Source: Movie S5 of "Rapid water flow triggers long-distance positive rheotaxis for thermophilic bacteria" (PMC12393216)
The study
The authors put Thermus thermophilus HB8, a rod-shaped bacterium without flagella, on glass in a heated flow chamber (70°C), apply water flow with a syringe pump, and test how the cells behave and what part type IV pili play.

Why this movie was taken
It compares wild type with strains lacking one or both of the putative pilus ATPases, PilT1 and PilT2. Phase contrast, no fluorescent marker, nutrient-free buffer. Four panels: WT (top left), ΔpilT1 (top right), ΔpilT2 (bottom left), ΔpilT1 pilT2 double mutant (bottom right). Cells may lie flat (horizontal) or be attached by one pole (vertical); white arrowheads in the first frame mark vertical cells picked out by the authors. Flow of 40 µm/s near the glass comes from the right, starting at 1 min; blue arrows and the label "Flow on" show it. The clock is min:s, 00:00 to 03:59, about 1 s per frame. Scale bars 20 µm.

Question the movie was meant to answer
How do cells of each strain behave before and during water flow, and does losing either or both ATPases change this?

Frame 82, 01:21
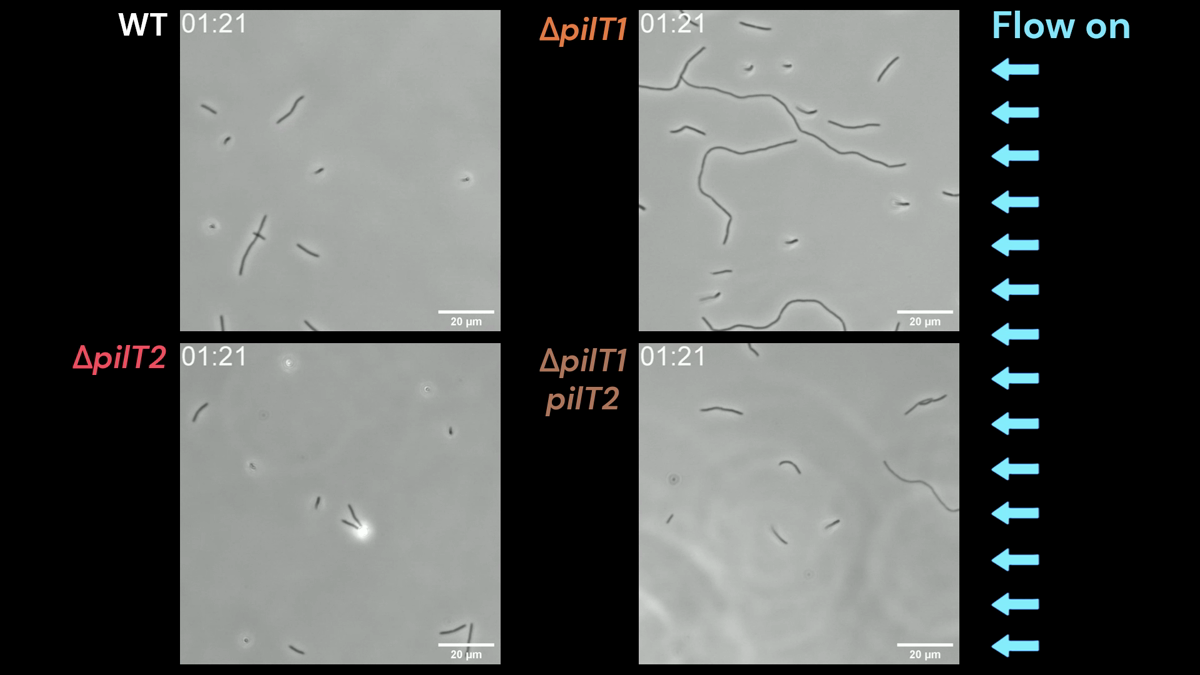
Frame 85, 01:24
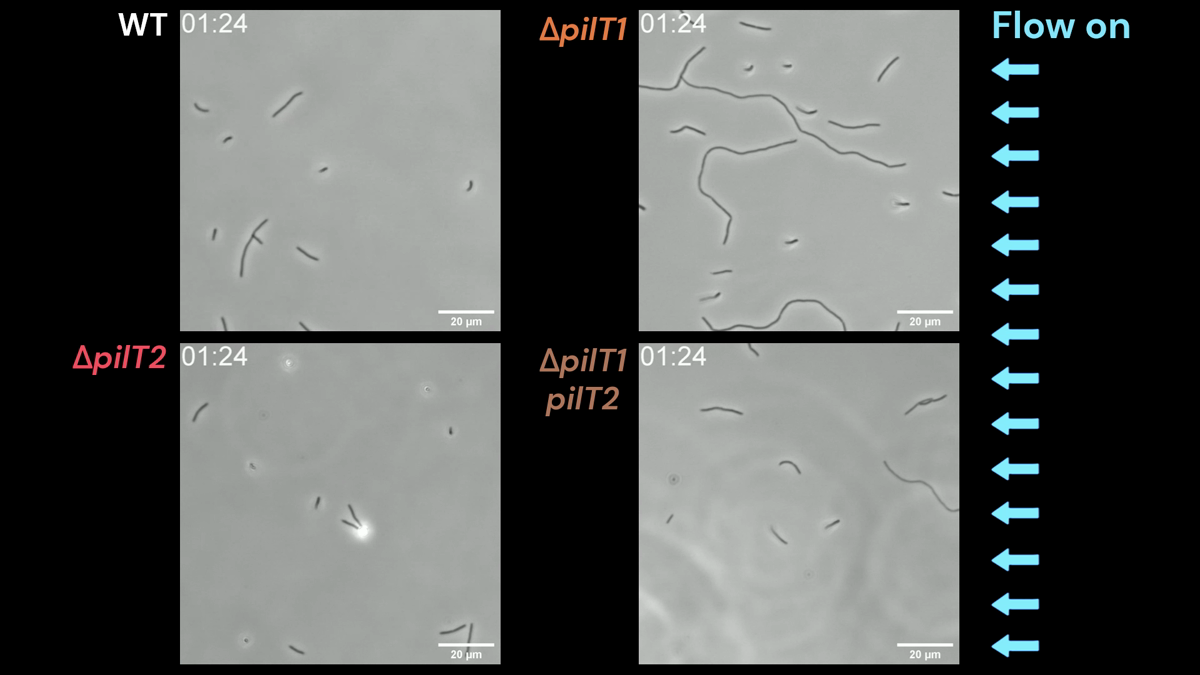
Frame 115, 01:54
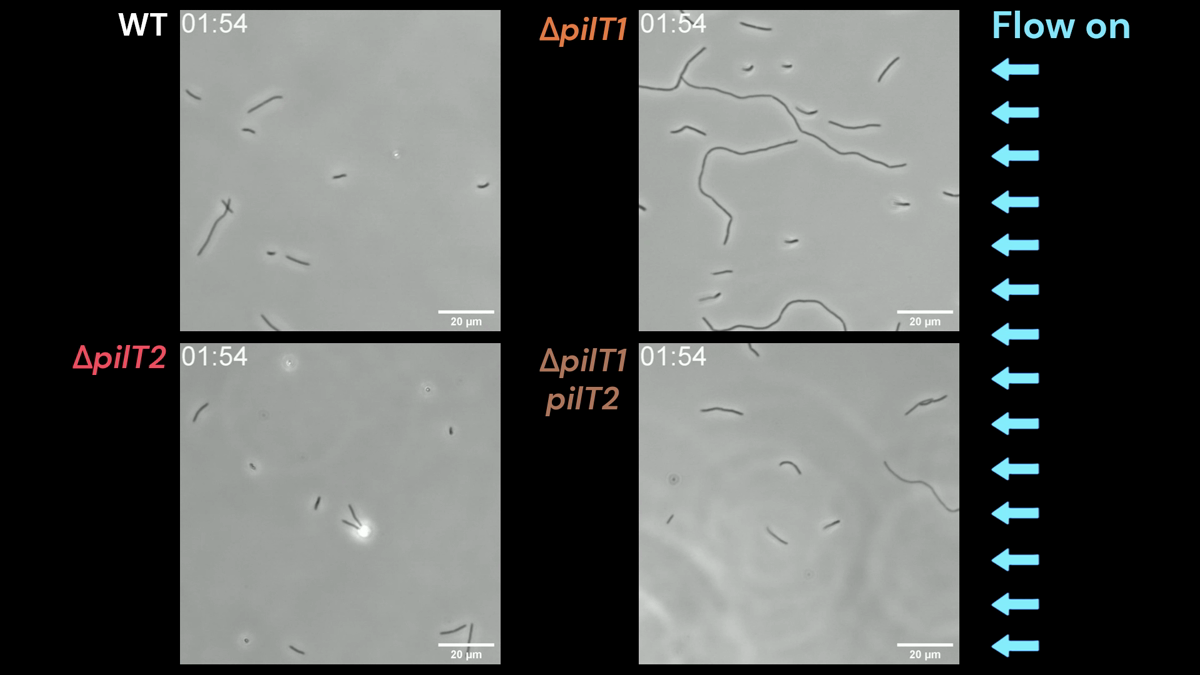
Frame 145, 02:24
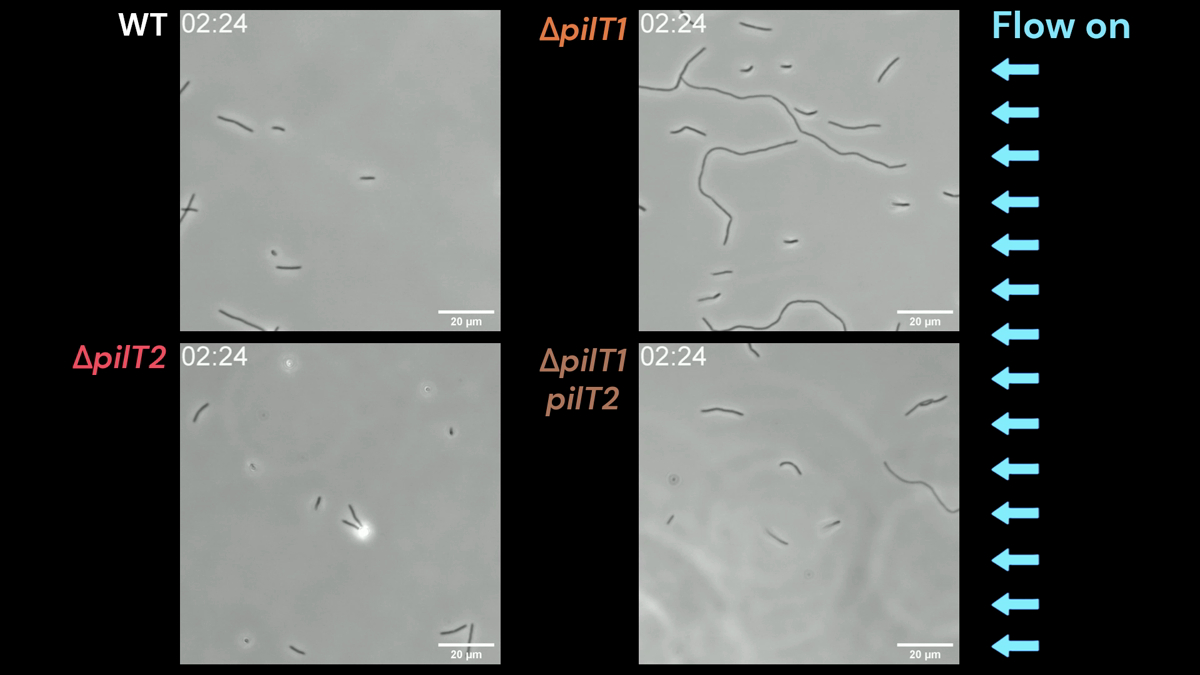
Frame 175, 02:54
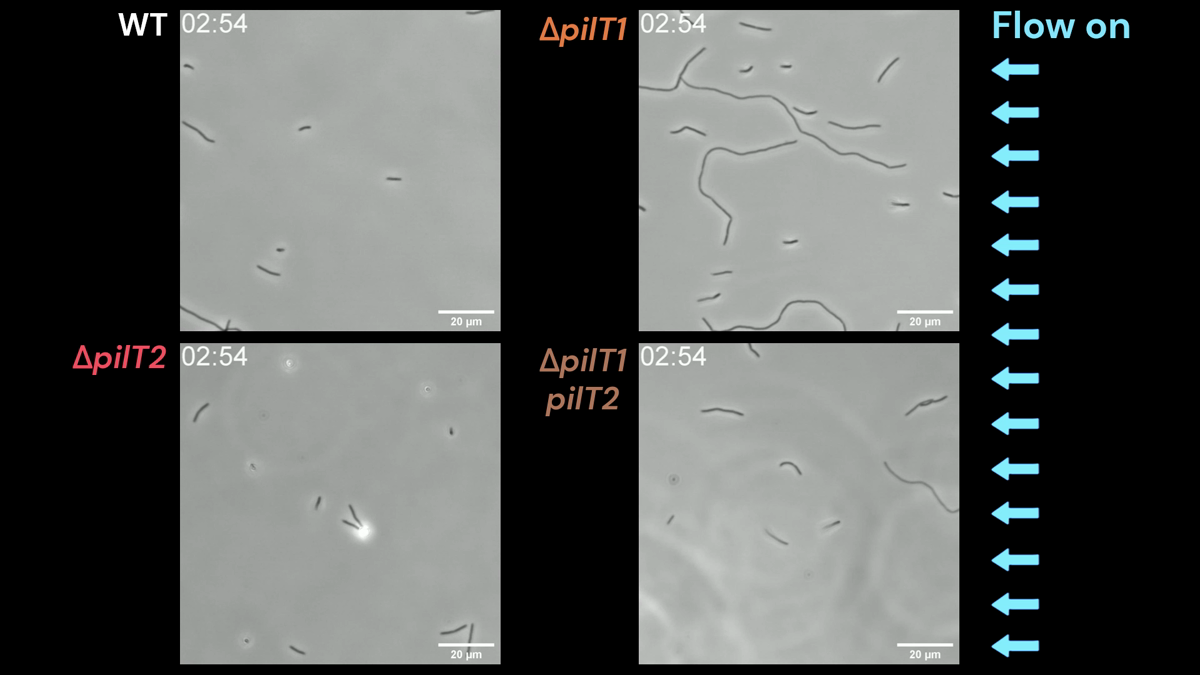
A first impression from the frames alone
Wild-type cells in one field travel in opposite directions under the same flow: short tilting cells upstream, longer flat rods downstream. Seen: before 01:00 headings are mixed. From about 01:21 short, repeatedly tilting cells gain ground against the flow for over two minutes, while rods of about 9-14 µm and longer go with it. The upper rod and its upstream-going neighbour pass each other, so opposite local currents are unlikely. Established: drag cannot push a cell upstream, and these rods lack flagella. Inference: pilus retraction biased by drag on a pole-anchored body gives upstream travel, while two-ended attachment with turnover gives downstream slip. Posture, length and gripping pole are confounded here. This is probably central to the paper's own result.

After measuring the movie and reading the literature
Short tilting cells go upstream, long rods downstream
In one stream of water, short bacteria that tilt up on one end crawl against the current while longer ones lying flat mostly go with it, and the source paper already reports and plots this split by posture.

Not tested: why. No movie I opened reverses the flow, shows cells without pili under flow, or measures tilt in three dimensions. What follows about motion is seen; what follows about pili comes from the paper.

Wild-type Thermus cells in this field do travel in opposite directions in one stream. In frames 82-240, all 5 tracks of short cells went upstream and 5 of 6 longer rods went downstream. A short cell and a 16 µm rod pass side by side going opposite ways, which excludes drift and opposed currents. Tracked mutant cells stay put.

Several measurements complicate the first reading. The two longest rods were already moving left at similar speed before flow. One 7 µm rod went upstream late. And just after flow began, one short cell lay flat and slid downstream at 48 µm/min, then stood on end and went upstream at 34. That last case goes against 'short means upstream', but it favours posture: same cell, same length, new posture, new direction. It is one cell.

Movie S2 repeats the split in 83 to 91 cells per window. Cells whose projected length varied, a rough sign of tilting, went upstream 34 of 45, 36 of 46 and 25 of 35, against 13 of 38, 14 of 45 and 19 of 49 steady cells; before flow there was no such difference (5 of 18 against 23 of 54). The windows reuse cells. The sign is imperfect: within 5.5-9 µm a broader test found no effect.

The upstream half of the interpretation is well supported, largely by the authors' experiments: pole-held cells are tilted by shear and pull themselves up-flow with pili. The downstream half, slip by two-ended attachment, is conjecture; active crawling helped by drag fits as well.

This is the source paper's central result. Figure 1B-F and H show vertical cells going upstream and horizontal cells downstream, and the Movie S2 legend says so. Figures 2 and 5 extend it to mutants and relatives. The group's review and an earlier model describe the upstream mechanism.

What remains is cell length within the strain. Velocity falls with apparent length under flow and not before it. Yet among steady cells the short-versus-long difference reaches significance in no single window by Fisher's test, although rank correlations in two of three do, and tilt makes cells look shorter. It is a lead, not a finding. The observation itself is real and already published.

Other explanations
1. Length, not posture. Sole cause 0.05; part-cause 0.3. FOR: S2 velocity falls with apparent length under flow (rho -0.31, -0.42, -0.48; flow off -0.11, p 0.4; n 83, 91, 84, 72), a check. AGAINST: one cell switched direction with posture at one length; long cells (11 µm or more) of varying length went upstream 24 of 44 against 18 of 72 steady ones; among steady cells short against long is 10/22 v 3/16, 6/16 v 8/29, 12/22 v 7/27, none significant by Fisher (p 0.17, 0.52, 0.08), though rank correlations were -0.32 (p 0.053), -0.33 (0.026), -0.54 (7e-5). Tilt also shortens projected length.
2. Pre-flow headings simply persist: 0.3 for the two longest rods; under 0.05 for short cells, which changed.
3. Downstream rods dragged passively by slip: 0.3; not separable from crawling here.
4. Opposed local currents, or drift: under 0.01; neighbours pass in opposite directions.

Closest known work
PMC12393216 (source, opened): same movies, same split by posture, with mechanism. Left over: the within-strain length trend, which I did not find in it and which is not established here.
PMC12024867 (same group's review, passages opened): vertical attachment, flapping, alignment, upstream travel; cites Shen 2012 (Pseudomonas) and Meng 2005 (Xylella), which I did not open.
PMC6787227 (model, passages opened): drag flips a pole-tethered rod, which twitches upstream, best near 0.1 Pa. Differs: a model with Pseudomonas-like parameters.

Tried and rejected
First segmentation returned nothing, replaced by a check. First S2 test counted broken tracks repeatedly (n=251, rho -0.50), replaced by fixed windows. Length variation as a tilt proxy: no effect at 5.5-9 µm and non-monotonic over bins (upstream 39, 78, 72, 60, 47%), so it is only rough. Bright halo as tilt proxy: near zero under flow. Static-debris drift check in S2: no static track, uninformative. My earlier statement that the strongest response was short cells turning upstream missed the short cell that first went downstream.

